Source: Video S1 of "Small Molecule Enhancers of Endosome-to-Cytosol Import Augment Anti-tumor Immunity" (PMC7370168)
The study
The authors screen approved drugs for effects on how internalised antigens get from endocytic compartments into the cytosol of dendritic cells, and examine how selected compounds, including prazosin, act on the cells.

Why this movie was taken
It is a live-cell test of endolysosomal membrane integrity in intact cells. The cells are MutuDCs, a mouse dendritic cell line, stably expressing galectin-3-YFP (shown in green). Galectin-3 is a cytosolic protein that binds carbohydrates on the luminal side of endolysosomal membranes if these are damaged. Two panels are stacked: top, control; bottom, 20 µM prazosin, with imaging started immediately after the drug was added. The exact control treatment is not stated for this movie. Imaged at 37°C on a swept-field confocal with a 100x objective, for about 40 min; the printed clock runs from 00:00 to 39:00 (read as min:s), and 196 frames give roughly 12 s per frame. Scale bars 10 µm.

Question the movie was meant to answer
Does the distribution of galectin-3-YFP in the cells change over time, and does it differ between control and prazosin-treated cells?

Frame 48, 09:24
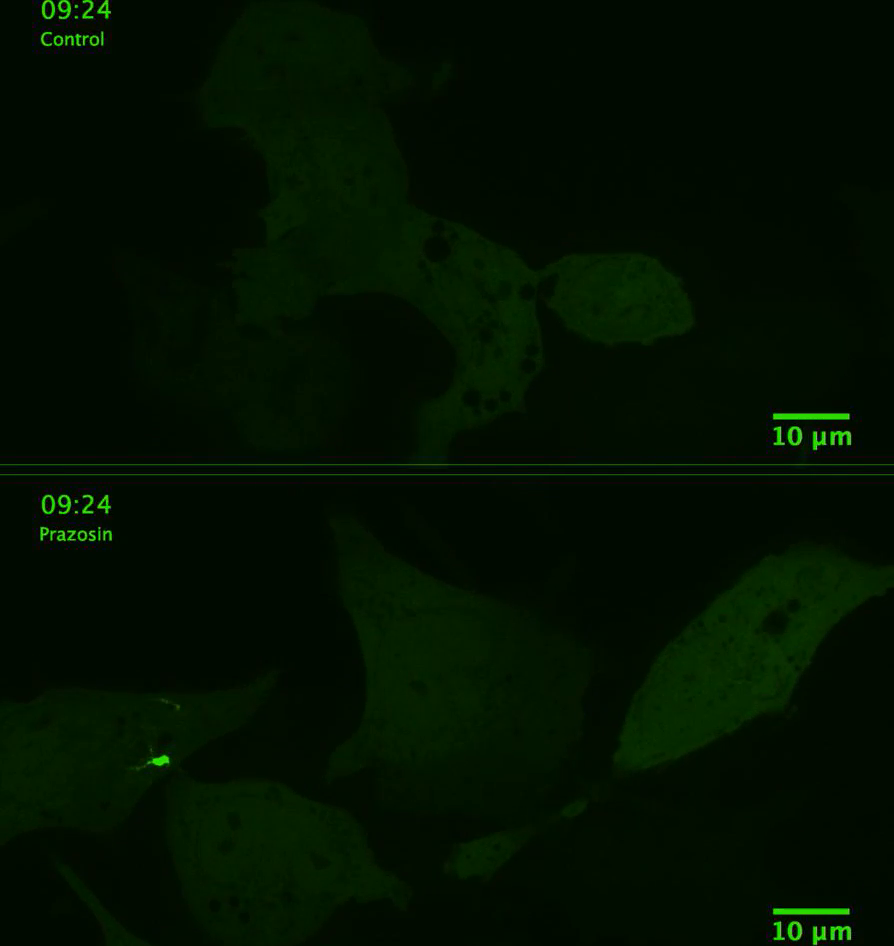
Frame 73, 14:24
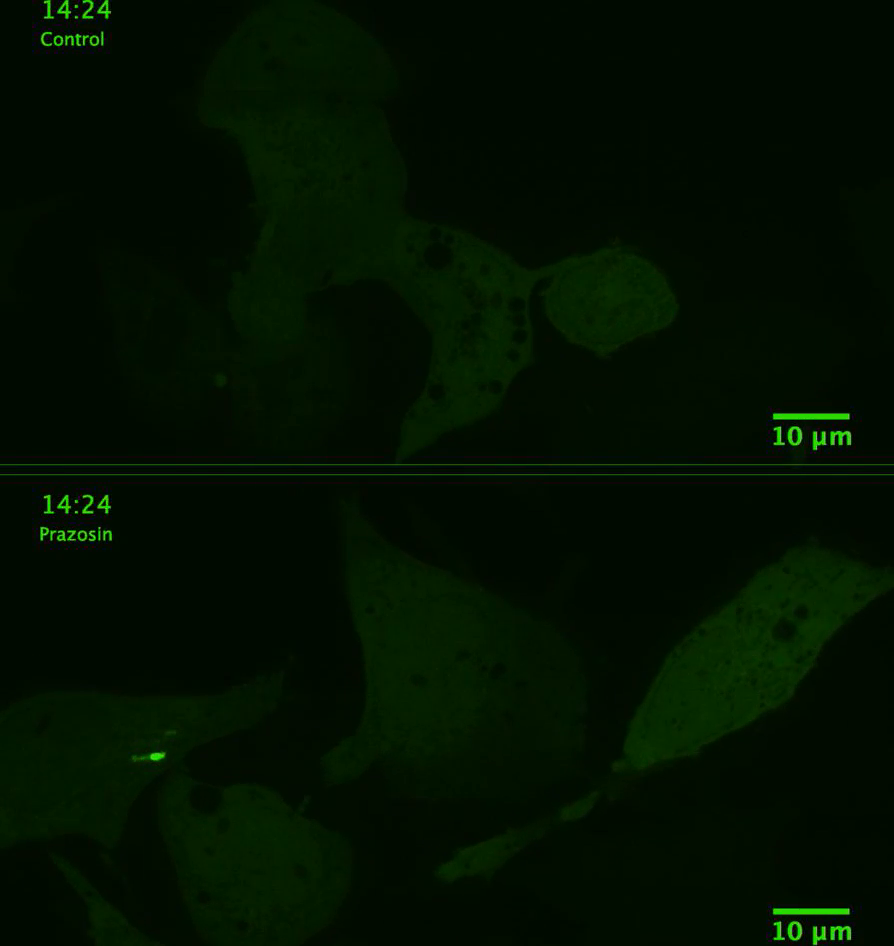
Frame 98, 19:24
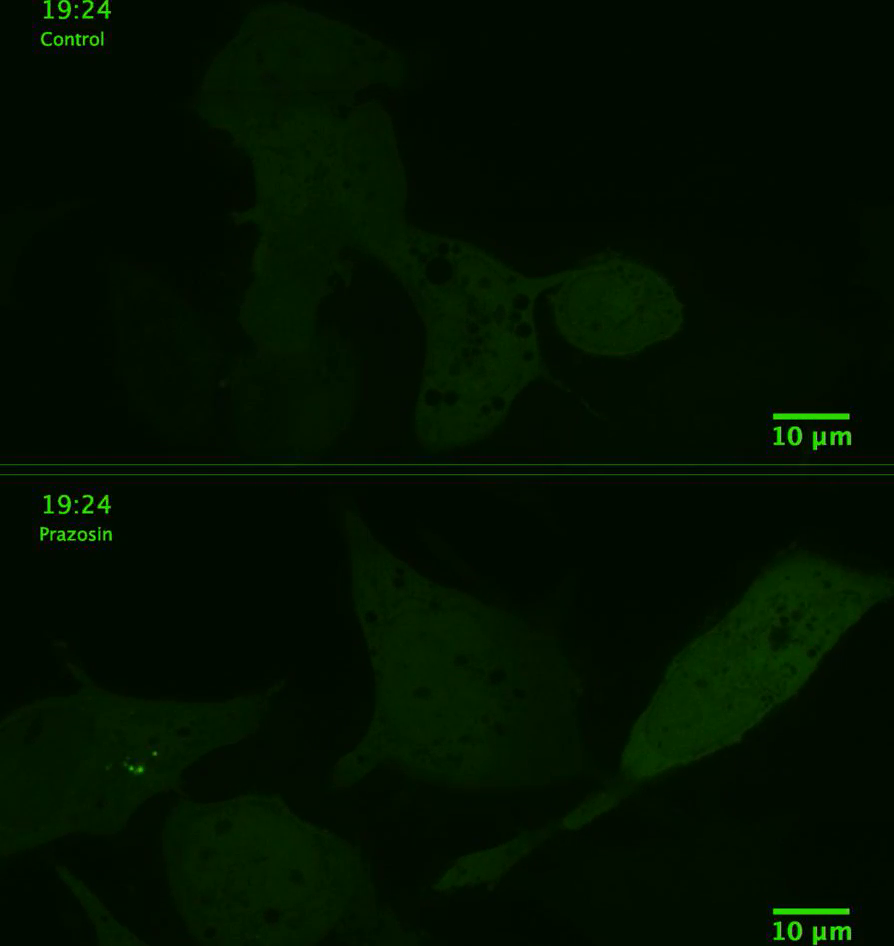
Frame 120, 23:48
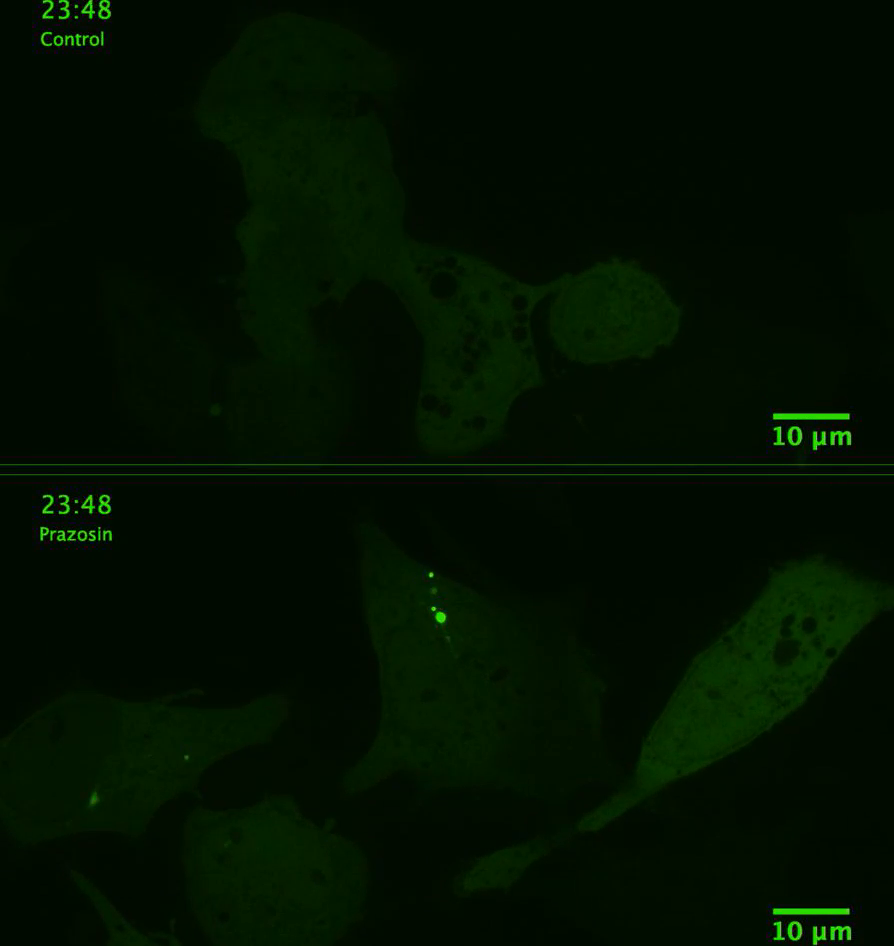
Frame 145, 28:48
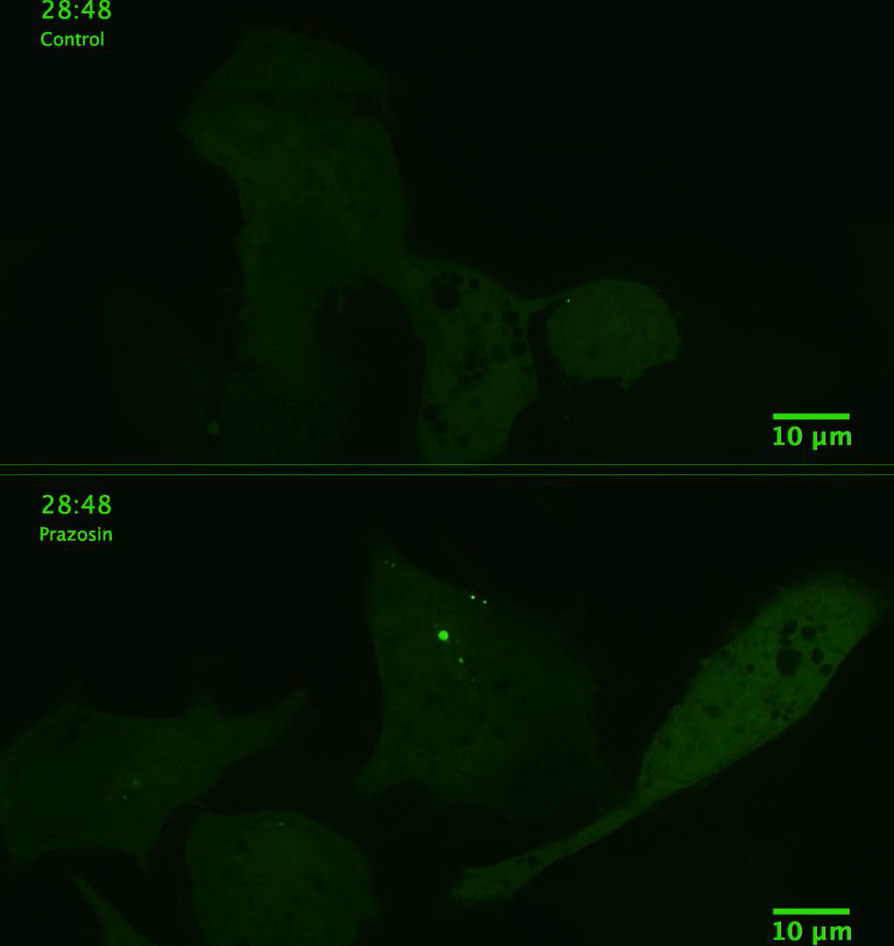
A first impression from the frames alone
Recurring shape sequence: thin streak, compact body, then separate puncta. Seen: the leftmost cell goes from streak (06:36) to compact body (07:48) to puncta (16:48-19:24). The central cell goes from elongated body (21:00-22:12) to round body plus puncta (23:48). The brightest goes from branched streak (30:00-32:12) to compact body (33:48), rounded lobes (35:36) and puncta (37:12 onward). The lower cell shows a faster version (11:00-13:12). The order repeats but the duration varies from about 2 to more than 10 minutes. Inference: this could be a stereotyped programme of tubule retraction, rounding and fission, or galectin crosslinking that bundles damaged membranes before they are dispersed or sorted for repair and lysophagy.

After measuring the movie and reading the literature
Damaged compartments stretch, round up, then scatter
In 4 of 4 prazosin-treated dendritic cells followed in one movie, membrane damage marked by galectin-3 began as one or two dots, became a streak, gathered into a compact body and ended as scattered dots, although in only 2 of the 4 did it run through these steps without overlap or reversal.

Galectin-3 binds sugars inside endolysosomes once their membrane is damaged. No test of mechanism can be run on this single-section movie: there is no 3D data, membrane marker, microtubule drug or galectin mutant. What follows is a description of shape, with causes marked as inference.

Four prazosin-treated cells each have one large burst of galectin-3-YFP, starting at frames 31, 55, 99 and 147. In 4 of 4 the burst begins as one or two dots, becomes a streak within a few frames, later gathers into a compact body and ends as puncta. This is the first reader's order plus an earlier dot stage. In the lower cell aspect ratio falls from 4.5 to 1.0 in about 50 s; in the brightest it falls from 7.1 to 1.5 in about 2.4 min, while length drops from 11.7 to 4.0 µm. The control panel, measured in the same way, has only small spots.

The order is strict in 2 of 4 events. The leftmost body lengthens again after its compact stage. The central cell has puncta beside its elongated body and a thin line late on. Nor is the signal constant during shortening: it falls 14% in the brightest cell, 36% in the lower and 34% in the central, and rises 48% in the leftmost. Pure reshaping of a fixed amount of labelled membrane is therefore not shown; label is also gained, lost or moved out of the section.

In the brightest cell a dark vacuole followed for about 9 min lost its contrast within 24 s where and when the streak appeared, with two neighbours unchanged. This is clear in 1 of 4 events, doubtful in the central cell and not found in the others.

The likeliest account, at about 0.6, is that prazosin damages tubular and vacuolar endolysosomes, galectin-3 coats them, and the coated structures shorten, round up and fragment. That they are tubules rests on their branching, the paper's wording and its dextran streaks in Figure 4D. Motor-driven retraction and galectin crosslinking cannot be separated, and section crossing may explain some late losses.

The paper reports recruitment to vesicular and tubular compartments and plots summed area; in the passages and figures seen it gives no order or timing. The nearest paper opened, PMC12459091, already describes tubules of damaged lysosomes that extend, retract and yield vesicles. What is left is galectin-3 on the elongated structures within minutes, in four cells of one field: a new case of a known kind.

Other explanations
1. Galectin-3 bundling or condensation as the main driver. FOR: compact lobed bodies, sudden losses, leftmost signal rises while compacting; galectin-3 condensates with LAMP1/2 are reported (PMC13542199). AGAINST: branched early tubules; splitting not explained. Not tested. About 0.2.
2. Different compartments crossing the section. FOR: single plane; central round body fades and a similar one reappears nearby (f175-189); one-frame drop in the lower cell; signal not conserved in 3 of 4; central neighbour vacuole fades at onset. AGAINST: gradual frame-to-frame shape change, staggered onsets, coarse order 4 of 4. About 0.1 for the whole sequence; likely for some late changes. Needs 3D data, not available.
3. Needle-like drug crystals. FOR: straight rod in the lower cell, straight streaks in Fig 4D. AGAINST: streaks bend, branch and collapse. Not tested. About 0.05.
4. Light damage or display/focus artefact. FOR: continuous imaging. AGAINST: no streaks or bodies in the control panel; brightness jump is before all events. About 0.03.

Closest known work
NEAREST OPENED: PMC12459091 (passages), LYTL: LLOMe-damaged lysosomes form tubules that extend via JIP4, retract via RILPL1/dynein and are sorted into vesicles. Same: tubules on damaged lysosomes, retraction, vesicles. Differs: LRRK2-driven, LLOMe for hours, other cells; ~14% of galectin-3-positive lysosomes carry LRRK2. LEFT AS NEW: galectin-3 lies on the elongated structures themselves, within minutes of onset, with the coarse order in 4 of 4 prazosin-treated dendritic cells.
PMC7156650 (passages): live galectin-9 after siramesine or chloroquine. Same: acute galectin recruitment by such drugs. Differs: no streak-to-body sequence in the passages read.
PMC13542199 (passages): galectin-3 condensates with LAMP1/2. Same: compact bodies. Differs: no tubular precursor in the passages read.
PMC7224388 (passages): galectin-3 puncta after LLOMe, cleared by lysophagy over hours. Differs: fixed cells, puncta only.
Abstract only, not opened: PMC11188082 (LYTL preprint), PMC7416114 (rupture of bacteria-containing vacuoles).
Searches match words in titles and abstracts, so absence is weak evidence.

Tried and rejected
First segmentation gave no output; rerun with a faster background. Focus or lamp change as common cause of onset: rejected. Duplicate frames: none. Strict one-way order: rejected, 2 of 4. Conserved signal during rounding as a general rule: rejected, 1 of 4. Vacuole loss as general trigger: rejected, clear in 1 of 4. Sudden loss at f63-64 as true dispersal: undecided against movement in z. Not run because impossible here: 3D, markers, drugs, galectin mutant.

